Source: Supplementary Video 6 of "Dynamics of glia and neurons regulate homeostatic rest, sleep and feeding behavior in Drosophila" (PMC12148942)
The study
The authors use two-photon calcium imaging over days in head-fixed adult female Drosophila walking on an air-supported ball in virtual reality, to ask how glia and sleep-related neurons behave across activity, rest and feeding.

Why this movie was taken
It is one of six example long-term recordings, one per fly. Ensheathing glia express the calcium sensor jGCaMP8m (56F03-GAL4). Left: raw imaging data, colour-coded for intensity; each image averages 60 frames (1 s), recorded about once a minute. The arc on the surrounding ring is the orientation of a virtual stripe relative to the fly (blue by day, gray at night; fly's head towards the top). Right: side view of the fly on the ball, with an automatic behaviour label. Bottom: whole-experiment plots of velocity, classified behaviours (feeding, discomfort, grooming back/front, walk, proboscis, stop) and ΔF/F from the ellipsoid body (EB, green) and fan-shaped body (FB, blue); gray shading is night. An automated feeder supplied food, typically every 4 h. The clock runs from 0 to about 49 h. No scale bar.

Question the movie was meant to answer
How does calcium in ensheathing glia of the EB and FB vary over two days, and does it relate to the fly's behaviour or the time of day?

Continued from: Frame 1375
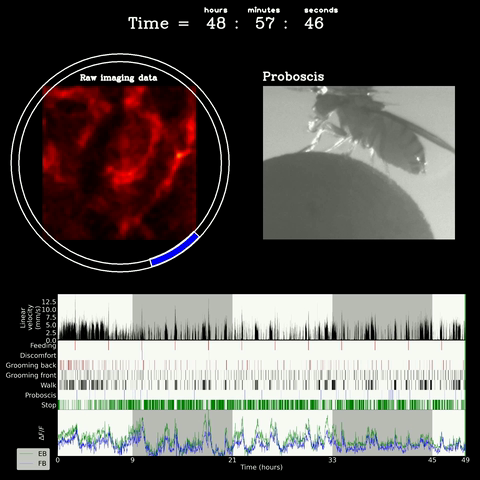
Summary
Ensheathing glia line the boundaries of central-brain neuropils. Their plotted jGCaMP8m signal rose and fell over tens of minutes to hours, with the EB and FB traces moving closely together. This fits a shared input that builds during active waking and declines during rest. Peaks came near 2, 6, 10, 13–14, 18, 20, 22, 24, 25.6–26, 30, 31.4 and 32.3 h, with troughs such as 7.4 h, 11.5 h, 19 h and 27 h. A walking bout at 33 h and the 34 h meal each brought another rise; later cycles near 37–38, 40.5, 42, 44, 46 and 48 h were smaller. Most climbs overlapped walking and most falls overlapped "Stop", although the climb toward 10 h came with little walking. The fly also alternated among standing, grooming and walking within minutes in nearly every sampled episode. The sheath changed by at most about 8% during these switches. Several of these small changes covered the whole field, and snapshots taken around walking tended to be slightly brighter, so a weak, faster component of locomotion or arousal probably sits on top of the slow one. Grooming on its own showed no consistent effect.

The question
The movie answers partly. The plots show slow, coordinated EB and FB calcium cycles that relate moderately to inactivity (lower signal when "Stop" dominates) and more loosely to walking. Time of day alone does not set the level: high peaks occur by night (10, 18 h) and day (24, 30, 32 h), and the second night stays low. The raw sheath dims evenly between 5:25, 10:51 and 16:15, as a calcium fall would produce. Over the whole recording, however, its brightness falls by nearly 40% and its pattern changes, with the upper junction fading while the lower rim brightens, so snapshots from different days cannot be compared directly and the traces are stronger evidence. Meals, walking and arousal overlap, "Stop" is not proven sleep, and this is one fly. The movie shows correlation; it cannot establish a sleep-need signal.

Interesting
1. Nearly every meal lies near a joint EB and FB peak, usually followed by decline. Hunger-driven walking could raise the signal, and satiety or post-meal rest could lower it. The association is fairly clear, its cause uncertain; peaks near 13, 24 and 32 h show that meals are not required. Randomising meal times, with sham feeder movements, would separate these.

2. Glial peaks shrink after about 34 h, even during dense walking at 43.5–45 h. The glia may adapt or the fly may be less aroused, but the fading, altered sheath pattern makes sensor loss or focal drift a serious alternative. I am confident of the reduction but not its origin. Co-expressing a calcium-insensitive fluorophore and imaging volumes would test it.

3. Within the sampled episodes, the sheath is roughly 5–8% brighter around walking, in most but not all of them. The example recording of another fly (fly 1) shows the same tendency. This could be a fast calcium response to stepping or arousal, or a brain-movement effect, and an 8% rise during standing near 16:18 shows it is not specific. Faster imaging with a calcium-insensitive reference would decide.

4. Proboscis events cluster near 40 h, mostly within "Stop", just before a small glial rise. This could be deep sleep, in which rhythmic extensions are known, but they also occur in awake flies (PMC12188248), and the events at 38:00, 38:01 and 48:57 fell among grooming and standing. Confidence is low. Arousal tests, high-resolution proboscis video and faster glial imaging could decide.

